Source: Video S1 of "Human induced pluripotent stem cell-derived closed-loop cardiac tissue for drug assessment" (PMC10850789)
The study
The authors plate cardiomyocytes made from human induced pluripotent stem cells (hiPSCs) as a monolayer in a silicone (PDMS) well with a pillar in the centre, so that the tissue forms a closed loop (called iCT). They compare tissues with and without a so-called traveling wave (TW) for maturation and drug response.

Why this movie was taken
It is part of the basic description of the device and of the TW group, at day 6 of culture. The cardiomyocytes come from the 253G1 hiPSC line carrying the calcium sensor GCaMP3 (green, brighter when calcium rises); this reporter line was used only for this kind of video. No drug is mentioned. Single panel; printed labels mark the tissue ("iCT with traveling wave", the authors' group name) and the "Pillar". By design the well is 8 mm in inner diameter and the pillar 3 mm. Frame interval, playback speed and microscope are not stated, and no clock or scale bar is visible in the frames shown.

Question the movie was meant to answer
How does the calcium signal behave across the tissue around the pillar, in space and over time?

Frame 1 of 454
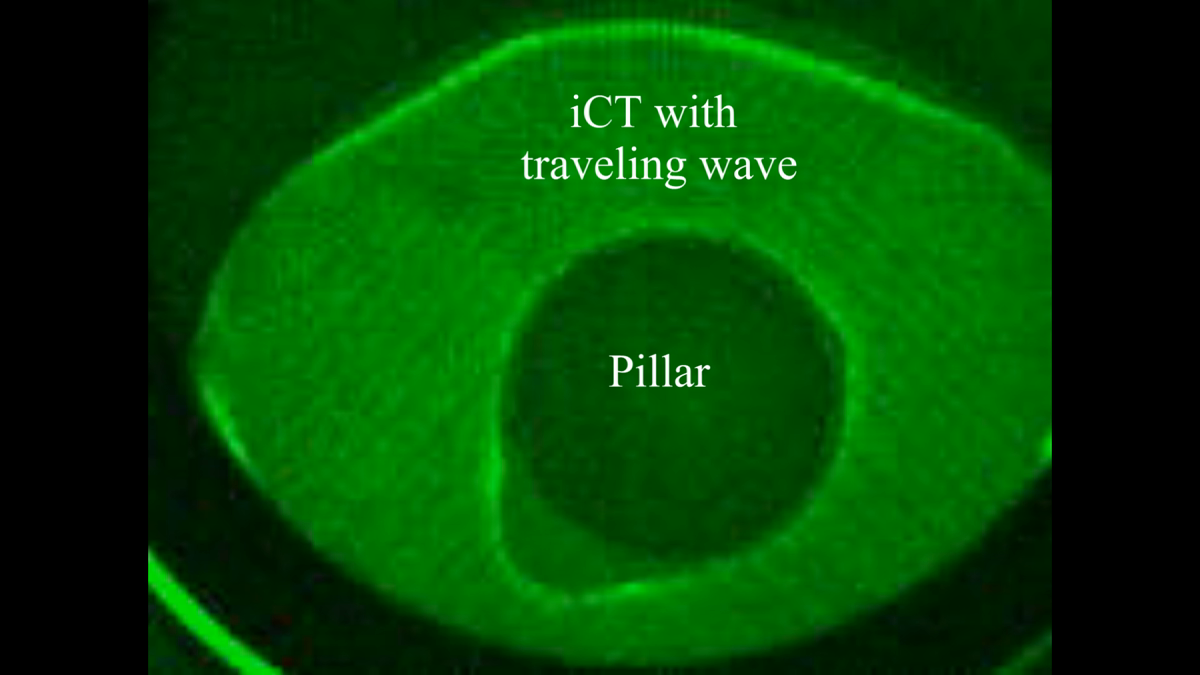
The cardiomyocytes form one continuous, electrically connected sheet that encircles a non-excitable pillar, so an impulse could in principle run round the ring and return to where it began. In such cells, depolarisation opens L-type calcium channels, the entering calcium triggers further release from the sarcoplasmic reticulum, and the rise drives contraction; gap junctions pass the depolarisation to neighbours. GCaMP3 reports the calcium step, so it follows the electrical wave with a short lag and outlasts it. The film asks whether calcium rises everywhere at once, spreads from a pacemaker site and dies out where fronts collide, or circulates around the pillar as re-entry, which requires each patch to recover before the front comes back.

At this moment the sheet shows moderate, fairly even GCaMP3 signal with no distinct wavefront, so a single frame cannot say whether it is resting between beats or late in a transient. The ring is intact where visible, though one side runs out of view. Its outer margin stands away from the well wall, and its inner margin has lifted off one side of the pillar, probably because contractile tension has compacted the sheet. The brighter margins probably reflect thicker, bunched tissue rather than higher calcium.

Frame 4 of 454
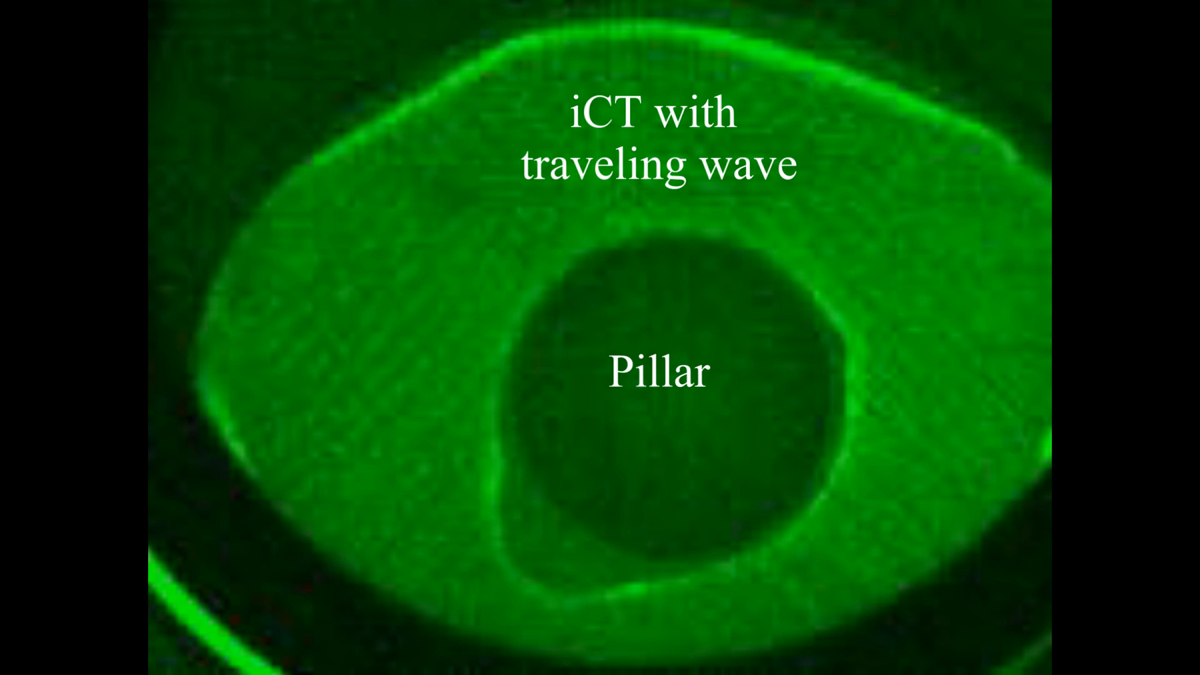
Calcium is probably rising in the cardiomyocytes on the side of the ring that runs out of view, opposite most of the lifted inner margin. GCaMP3 signal climbs there over these frames, while the broad tissue across the pillar, which began near its peak, fades together with its inner margin. The ring is therefore not rising in unison: its two sides are in opposite phases of the calcium cycle, as expected if excitation passes from patch to patch through gap junctions. The gradient is shallow and has no sharp front, probably because each transient lasts long enough for activated tissue to span much of the loop.

On the brightening side, the outer margin and the edge beside the pillar stand out more crisply, but their outline stays essentially in place, so this reports more calcium signal in thick margin tissue rather than visible shortening. The direction of travel, and whether the wave circulates or comes from a pacemaker, remain unresolved.

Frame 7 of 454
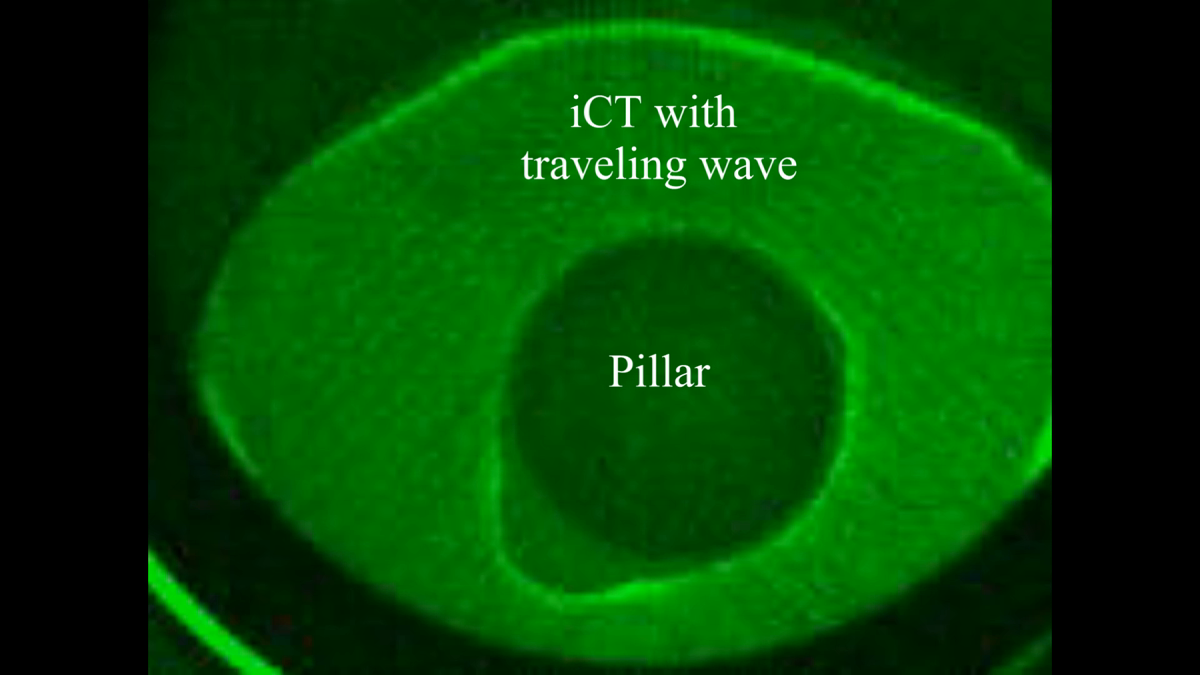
Calcium now seems to be rising in the narrow part of the ring, next to the side that brightened first, while it falls in the broad tissue on the far side of the pillar. GCaMP3 signal gains gradually in this narrow strip and along the adjoining lifted inner margin. Over the same frames the outer margin and neighbouring sheet across the ring dim. The high-calcium sector thus appears to be shifting clockwise around the pillar, with recovering tissue probably ahead of it.

This fits gap-junction spread from patch to patch, while the fading cells are probably returning calcium to the sarcoplasmic reticulum through SERCA and exporting it through the sodium-calcium exchanger. That recovery would be needed for re-entry, but this is only part of a circuit, and a pacemaker wave passing through could look the same. The gain at the lifted edge may also include some movement or thickening as cells shorten.

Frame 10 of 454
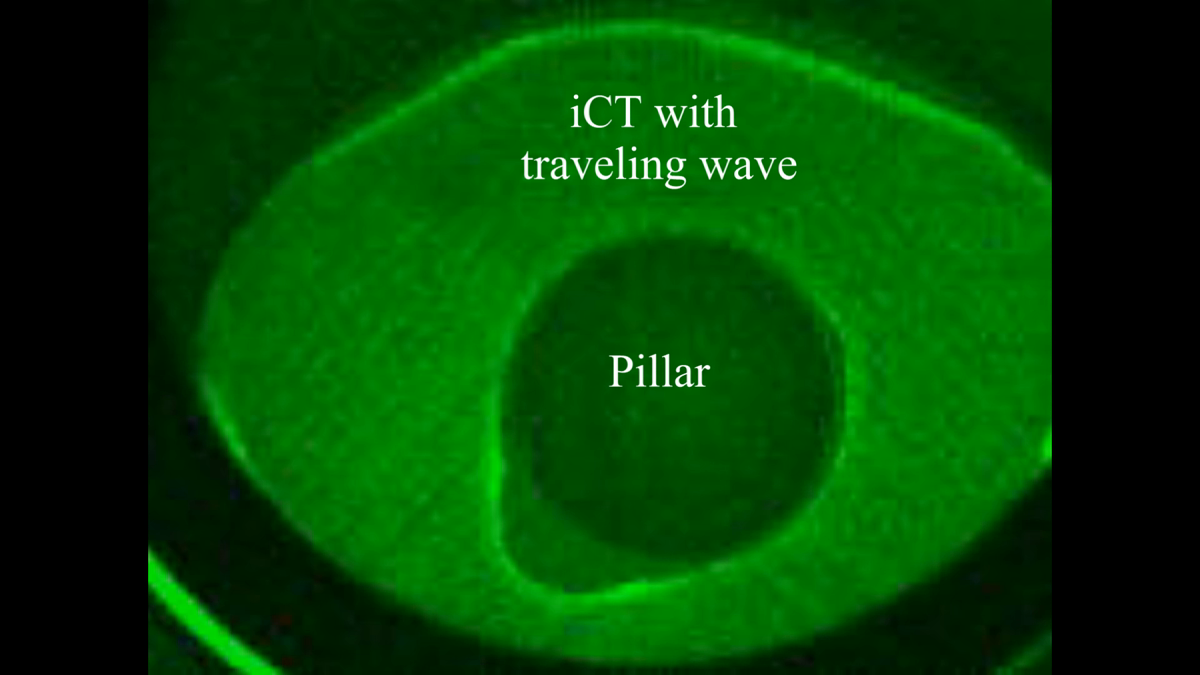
The calcium rise has now moved into the broad tissue beside the lifted inner margin, the next sector clockwise from the narrow strip. GCaMP3 signal climbs steadily in these cardiomyocytes and along both their free margins, most clearly at the detached edge. On the side that brightened first, the sheet and the edge beside the pillar dim, so those cells are probably past their peak and clearing calcium. The far outer margin keeps fading, which suggests it is still recovering from an earlier activation.

Three neighbouring sectors have thus brightened in sequence, which strengthens the case for one-way conduction around the pillar and argues against synchronous activation. No opposing front is seen approaching from the far side. Re-entry is now more plausible, but the test is whether the fading far tissue brightens next and the wave then returns to where it was first seen. The bright detached edge may partly reflect thicker tissue, although the adjoining sheet brightens too.

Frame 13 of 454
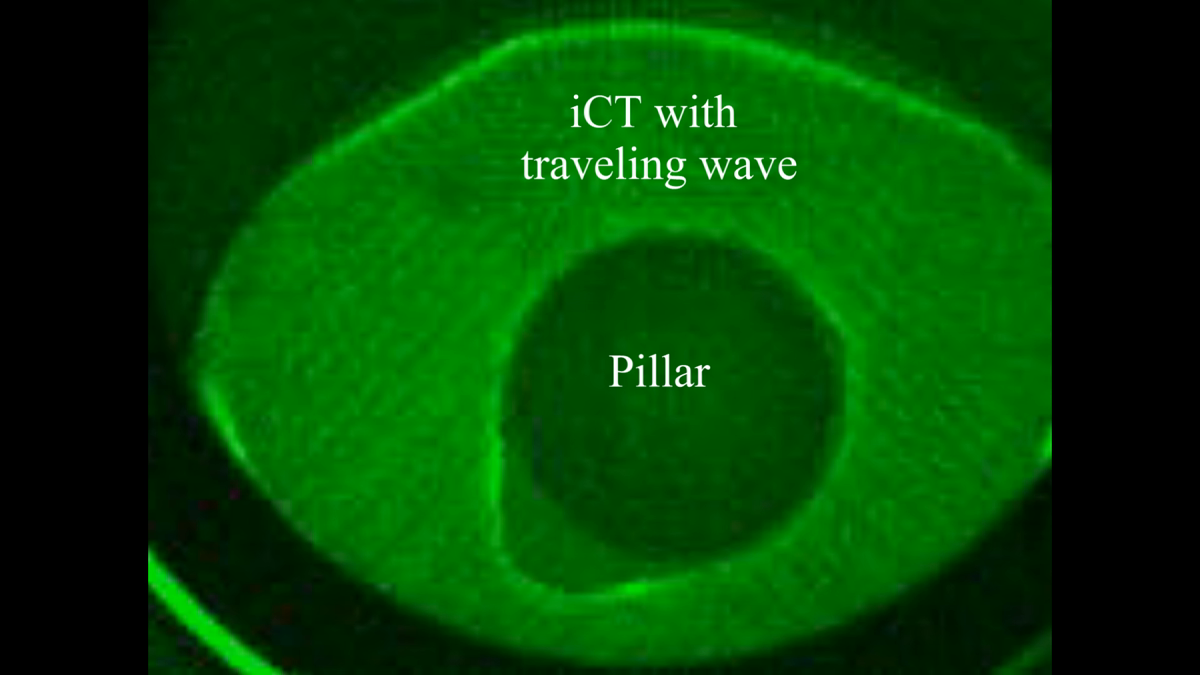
Calcium is now rising in the cardiomyocytes that link the broad tissue beside the lifted margin to the far side of the ring, so the activated sector has moved on clockwise. GCaMP3 signal climbs in this sheet and along the adjoining outer margin, which had been fading. That margin brightens without a detectable change in its outline, so the signal there is better read as calcium than as a contraction pulling on the edge.

Behind the wave, the lifted edge next to the narrow strip dims, consistent with those cells passing their peak and starting to clear calcium. Further ahead, the distant stretch of the far outer margin is still dim, so excitation has probably reached only the near end of the far tissue.

The prediction from the last note is therefore partly met: tissue that was recovering is being activated again, in the expected order. A completed circuit, which re-entry requires, has not yet been seen.

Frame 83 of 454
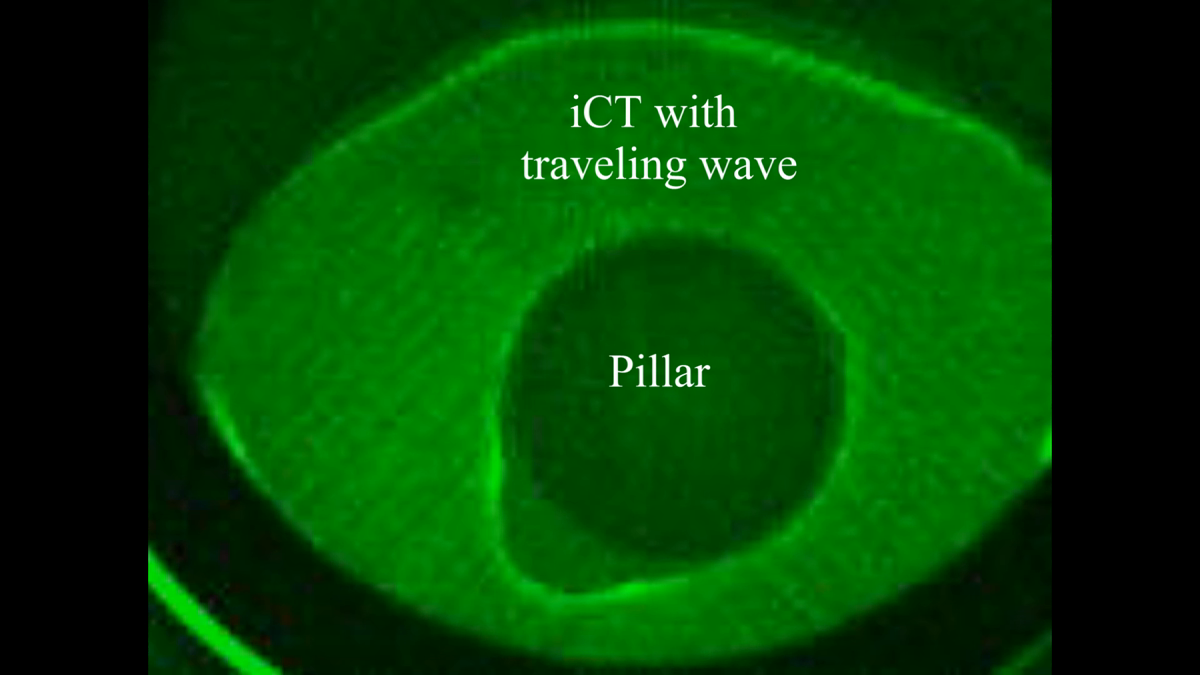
The calcium wave completes the circuit around the pillar, the evidence earlier notes lacked. The side that brightened first rises again from about frame 14 and peaks near frame 18, roughly 13 frames after its first peak, and the same order then repeats turn after turn. In the latest cycle, GCaMP3 signal peaks in the broad tissue beside the lifted margin, then in the far tissue, then on the side running out of view, then in the narrow strip, and is rising in the broad tissue again. Each sector dims before its turn returns, so calcium is cleared and excitability recovers in time for the next front.

Sustained re-entry is the best reading: the front probably re-excites recovered cells through gap junctions, with the inexcitable pillar preventing a short cut. Only the outer part of one side is out of view; the band next to the pillar is visible all the way round, and timing advances through it without a jump, covering exactly one period per turn. A pacemaker in the hidden periphery should excite that side from the outside inward, but there the tissue near the pillar leads. No colliding front appears.

A turn takes about 12 frames, clockwise. The sheet's outline and lifted margin are essentially unchanged, so the beating has not visibly torn or detached it further.

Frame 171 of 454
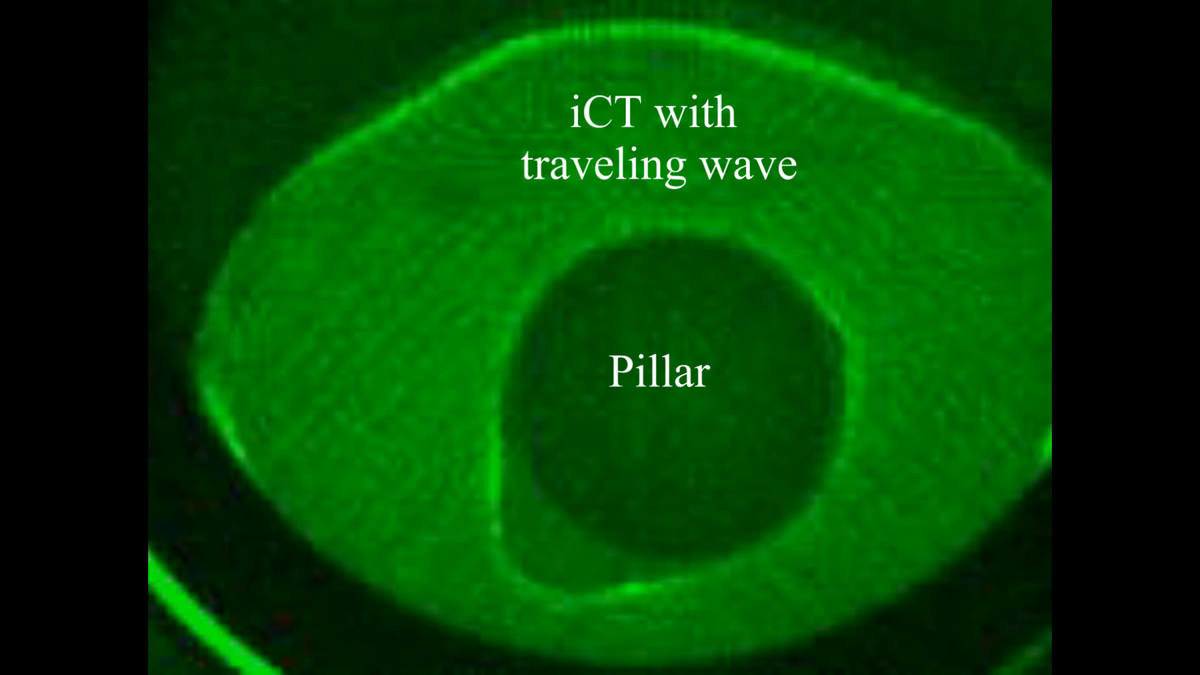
The calcium wave is still circulating clockwise, and the tissue's state is essentially unchanged. In the latest cycle, GCaMP3 signal leaves the broad tissue beside the lifted margin, moves through the far tissue to the side running out of view, passes the narrow strip, and brightens the lifted edge and broad tissue again. The current frame catches the broad tissue just past its peak, as the far outer margin brightens.

The pace held throughout at about 12 frames per turn, so a little over seven circuits separate this frame from the last. Such steadiness fits re-entry anchored to the pillar, with path length and conduction speed setting the period. A regular pacemaker with one-way block could also keep time, but its firing would have to coincide with the wave's return on every turn, because no pause or step interrupts the sequence round the pillar.

The broad tissue dims visibly before each new rise, with no build-up of signal, so its calcium handling appears to be keeping pace with this imposed rhythm. The sheet's outline and lifted margin are also stable, with no sign of progressive detachment.

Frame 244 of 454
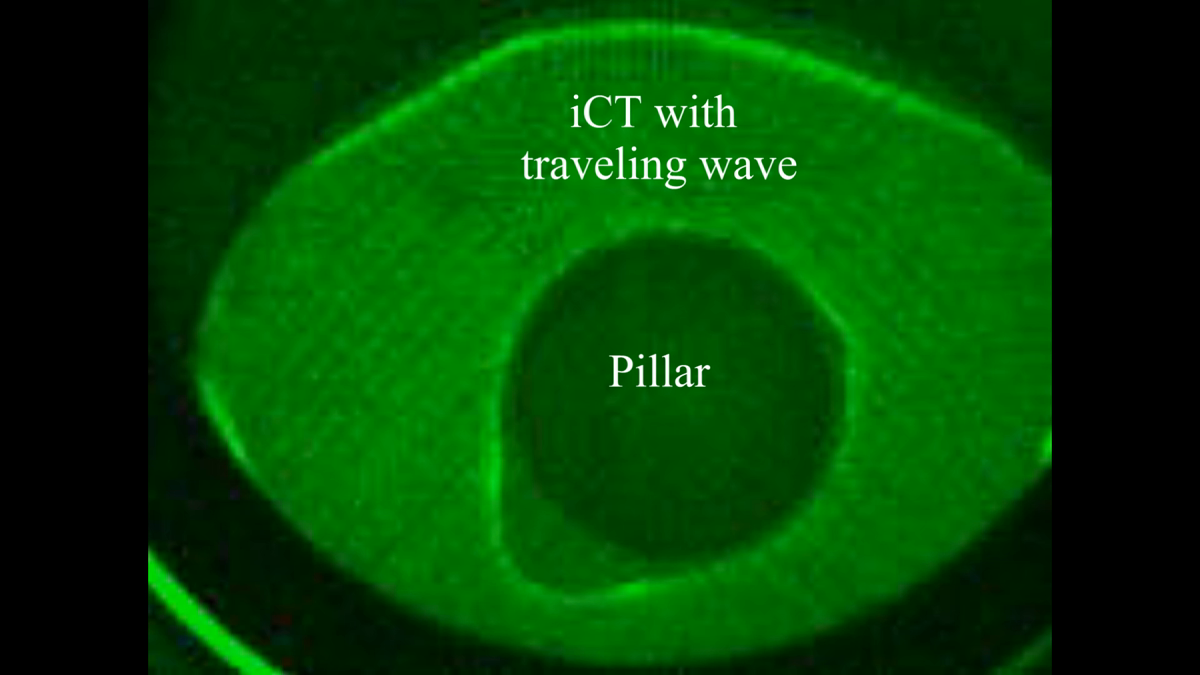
The calcium wave keeps circulating clockwise, and the tissue's state is essentially unchanged. In the latest cycle, GCaMP3 signal passes from the broad and far tissue to the side running out of view, then through the narrow strip and lifted edge, and back into the broad tissue. The current frame catches almost the same phase as the previous one, 73 frames earlier. At about 12 frames per turn that is six circuits, with no net drift in period.

Because the loop's outline is also stable, its average conduction speed has probably changed little. hiPSC-cardiomyocytes usually beat spontaneously, but slowly: earlier 3D rings from the same cell line beat at about 0.2 Hz without a circulating wave and about 2.4 Hz with one on day 6 (PMC7070090). A wave that returns so often probably captures any pacemaker cell before it can fire, which may explain why no competing front appears here.

On the side running out of view, the edge beside the pillar and the bright outer patch brighten and fade with each passage. The inner edge hardly shifts; the outer patch also seems to grow and shrink, but it is cut off at the limit of view. Contraction is expected after each calcium rise, yet it cannot be followed here.

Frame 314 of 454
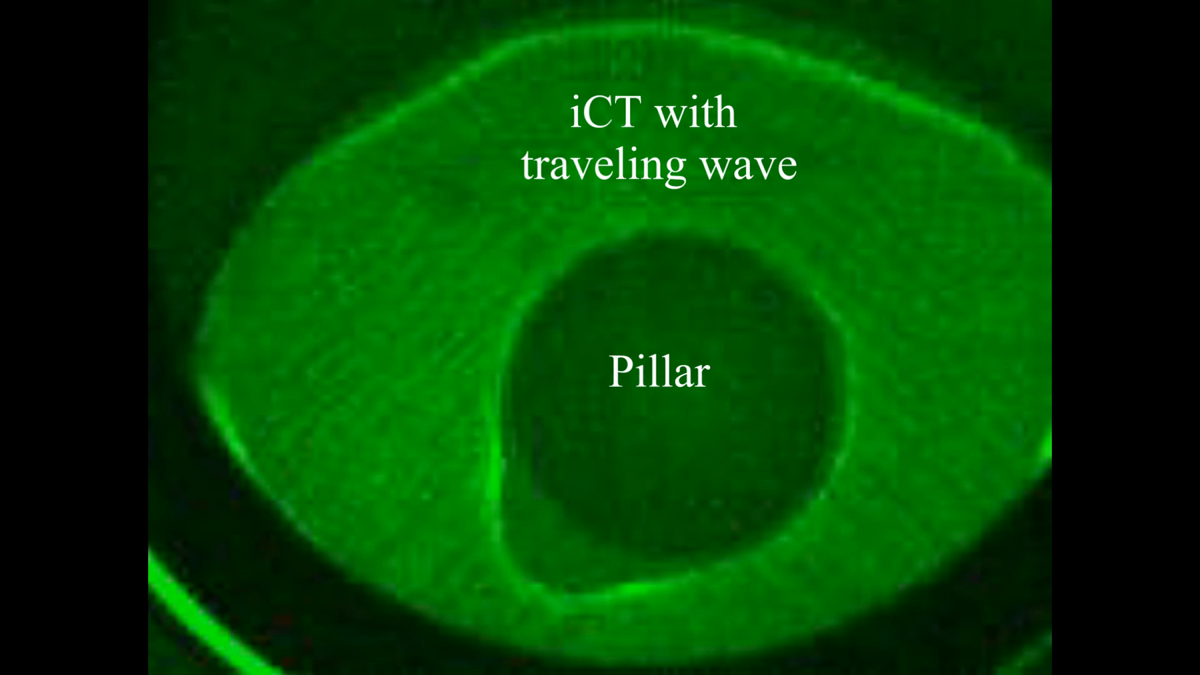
The calcium wave is still circulating clockwise at about 12 frames per turn, and the tissue's state is essentially unchanged. The current frame falls slightly earlier in the cycle than the last: the lifted edge and adjoining broad tissue are bright, while the side running out of view is relaxing. Six turns take about 73 frames, and only 70 have passed, so this small phase difference fits an unchanged period.

On the relaxing side, the edge beside the pillar brightens and fades with its neighbouring sheet, while its outline barely moves. Those cells therefore clear much of their calcium signal within each turn, consistent with recovery before the next front arrives, although calcium cannot directly show when sodium channels recover, and mechanical relaxation is not resolved.

A path hugging a 3 mm pillar would be roughly 9 mm long. The sheet's inner margin, with its lifted stretch, is about 13% longer, near 10.7 mm, or about 0.9 mm per frame. This is nominal: on that scale the visible sheet alone would already be about 8 mm wide, hard to fit inside an 8 mm well. Without the frame interval, it cannot be converted to a conduction velocity.

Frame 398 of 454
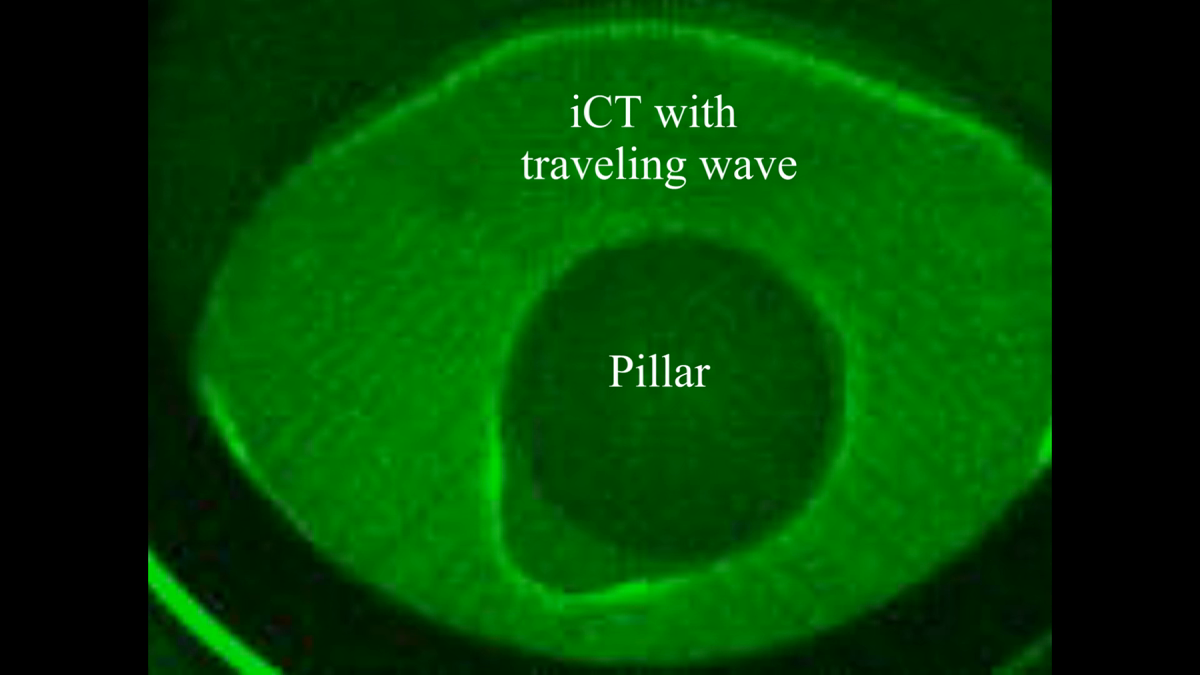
The calcium wave still circulates clockwise, and the tissue looks unchanged. The current frame nearly matches the phase of the previous one, with the lifted edge and broad tissue bright again; 84 frames is almost seven turns at about 12 frames each, so the period shows no drift. The preserved outline and the renewed dimming between beats also give no sign of tearing or building calcium overload.

Within each turn, GCaMP3 signal peaks near the pillar before it peaks further out. In the broad sector the delay from the inner to the outer tissue is a little over one frame, about a tenth of a turn, and the side running out of view shows a similar, slightly smaller delay. The front therefore curves backward toward the periphery, as expected when outer cells lie on a longer path around the obstacle. The delay grows steadily across the interior of the sheet, so bunching at the two edges cannot account for it. It also places the leading part of the wave at the pillar, which fits a circuit anchored there.

